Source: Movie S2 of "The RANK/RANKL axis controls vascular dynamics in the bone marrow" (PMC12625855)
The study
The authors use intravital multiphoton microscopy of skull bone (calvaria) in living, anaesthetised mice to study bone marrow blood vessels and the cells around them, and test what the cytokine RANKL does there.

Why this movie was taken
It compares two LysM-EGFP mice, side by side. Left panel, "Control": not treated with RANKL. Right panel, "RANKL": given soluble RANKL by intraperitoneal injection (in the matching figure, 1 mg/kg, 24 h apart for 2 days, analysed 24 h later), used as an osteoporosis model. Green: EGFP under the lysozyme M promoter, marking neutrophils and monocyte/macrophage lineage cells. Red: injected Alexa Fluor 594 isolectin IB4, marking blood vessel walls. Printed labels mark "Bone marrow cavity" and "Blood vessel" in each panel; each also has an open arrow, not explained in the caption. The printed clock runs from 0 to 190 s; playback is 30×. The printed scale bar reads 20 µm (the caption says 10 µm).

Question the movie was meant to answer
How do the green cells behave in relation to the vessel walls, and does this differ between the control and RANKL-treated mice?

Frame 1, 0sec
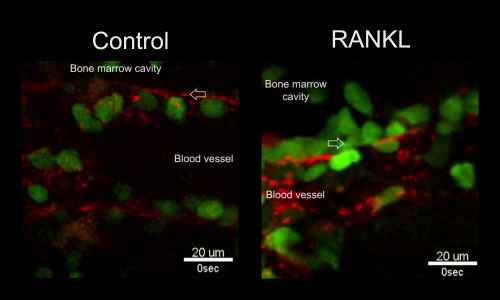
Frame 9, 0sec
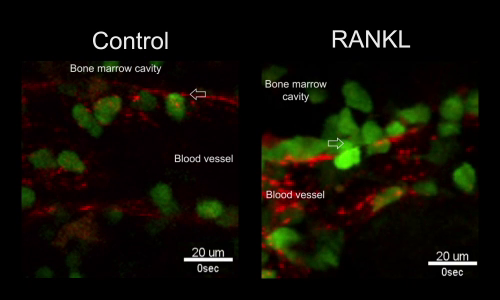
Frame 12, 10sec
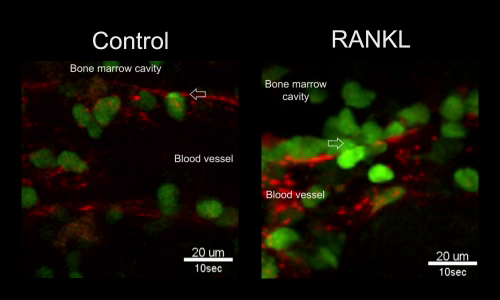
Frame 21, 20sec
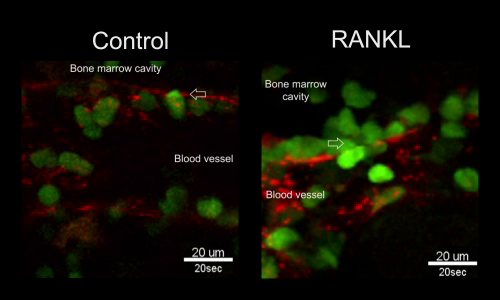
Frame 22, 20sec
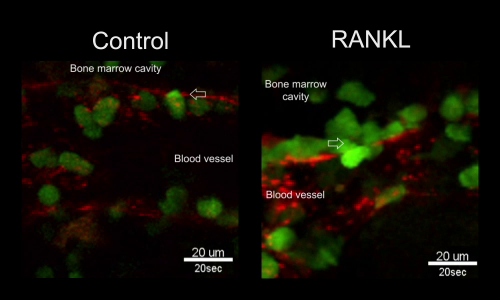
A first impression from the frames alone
Crossing takes place at a lectin gap that exists before the cell enters and is already occupied by marrow-side myeloid cells. Seen: the lectin line is interrupted at the arrow at 0 s, with LysM-EGFP cells packed behind it, about 100 s before the head emerges. The luminal cell stays and remodels at this gap. Inference: this may be a lasting portal, either a preferred exit/entry site or one kept open by perivascular cells or by RANKL, rather than a pore made by the crossing cell. Patchy lectin labelling could mimic it.

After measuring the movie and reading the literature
White cell crosses at an unstained wall gap
In the one crossing seen in one RANKL-treated mouse, a white blood cell left a bone-marrow vessel at a spot where the wall stain was already missing about a minute before the cell pushed through, but one event with one stain cannot show that the spot was a real or lasting opening.

The tests that would prove a portal (an independent endothelial label, leakage at the gap, repeated crossings, removal of perivascular cells) cannot be run on this movie. What follows rests on one crossing in one RANKL-treated mouse.

The missing stain is real at the start. At 0 s, six of six wall positions inside the gap that no cell covers are as dark in the lectin channel as the vessel lumen; in all images together, none of 913 uncovered positions elsewhere on this wall is that dark. This directly seen patch is about 2.7 µm long. The full lectin-poor stretch is perhaps 8 µm, but that width relies on subtracting green bleed-through and vanishes with a weaker subtraction. Part of the gap the first reader saw is simply the luminal cell lying over a dim line.

The cell already touches the edge of the gap at 0 s. It crawls into it, pushes a narrow peak to the marrow side at about 60 s and shows a clear head by about 120 s, its neck inside the gap. So missing stain precedes visible entry by about a minute, yet an opening made before filming cannot be excluded.

Persistence is not shown. The site is covered for most of the movie, and after the crossing only two of eight uncovered positions are at background. The site is dimmer than its neighbours, no more.

Marrow cells do lie behind the gap, but they line 92-100% of the wall in every segment and are not brighter there. They give no reason to think they hold a gate open.

The control crossing does not repeat the finding. Its lectin line has a dip beside the entry site, well above background (49-58 against 8-12), and is fairly continuous later. One random RANKL crossing would fall in the gap about 15% of the time. Reuse is untested because the first cell plugs the site almost to the end. Movie S1 has neither lectin nor green cells.

The paper prints the crossing itself in Fig. 2D but no earlier time, and the passages I read do not discuss a gap; Figs. S2 and S3 show other experiments. Pre-existing weak spots used by leukocytes are established in venules, and crossing hot spots linked to junctions or to neighbouring macrophages are known too. What could be new is such a spot for entry into a marrow sinusoid. I judge weak lectin labelling over a wall that is present most likely (about 50%), with a true opening that existed beforehand at about 30%.

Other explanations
1) A true opening or loose junction present before the cell pushed through (about 30%). For: 6 of 6 uncovered positions at background at frame 1, ~60 s before the first marrow-side peak; the cell crawls to the site. Against: 1 crossing only, ~15% by chance; no leak tracer; background level not maintained after crossing (2 of 8).
2) An opening made by this cell or an earlier one before filming (about 15%). For: the cell already touches the gap edge at frame 1. Against: the dark patch at frame 1 lies beside the cell, not under it.
3) Artefact alone: cell cover, spectral unmixing, or wall tilting out of focus (about 5%). It accounts for the gap's apparent left part and makes its full width depend on the subtraction. Against: uncovered pixels at frame 1 need no subtraction.
4) A portal held open by perivascular cells or by RANKL (not separately weighted; a sub-case of 1). No evidence for it: marrow cells back the wall everywhere; one mouse per panel; the control has a weaker dip and a different lectin level.

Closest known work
Nearest: PMC6530229 (opened), review: several leukocytes leave venules through the same pre-existing matrix low-expression regions, aligned with endothelial junctions and pericyte gaps. Same: a weak spot in the wall that precedes crossing. Differs: venules of cremaster and other tissues, matrix labels, many cells. Left as possibly new: one lectin-poor entry spot in a marrow sinusoid.
PMC8437435 (opened): neutrophils crawl to junctional membrane protrusions; same crawl-to-site, different mechanism and system.
PMC10378177 (opened): vessel-associated macrophages create ICAM-1 hot spots in inflamed gut; same perivascular-cell idea, tested there by depletion.
PMC9715433 (opened): lymphocyte hot spots in lymph-node venules, outer ones at stromal cells covered by dendritic cells.
PMC6211653 (opened): megakaryocyte protrusions across marrow sinusoids; opposite direction.
PMC10407253 (abstract only): first neutrophils prepare sites for later ones.
No paper on pre-existing lectin gaps as marrow entry sites was found in 10 searches.

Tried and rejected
Tests the portal claim needs: (a) independent endothelial label, (b) tracer leak at the gap, (c) reuse by a second cell, (d) several crossings mapped against gaps, (e) perivascular-cell or RANKL manipulation. None can be run here. For (c), other luminal cells sit just below the site at frames 96 and 146 but the first cell is then plugging it, and it is free only in the last image, so non-reuse is not evidence either way. For (d), there is one crossing per panel.
Run and negative: enrichment of marrow cells at the gap, none; background level after crossing, only 2 of 8 uncovered positions at frame 196; control repeat, no; width independent of bleed coefficient, no, vanishes at 0.20. My first version said the gap stays unstained to the end; withdrawn.
Also: drift excluded; repeated images recognised; a marrow-side bright lobe near the arrow tip at frames 6-46 might be an early protrusion of the crossing cell, which would shorten the lead time; read as a separate cell without certainty. Scale bar not measured automatically.

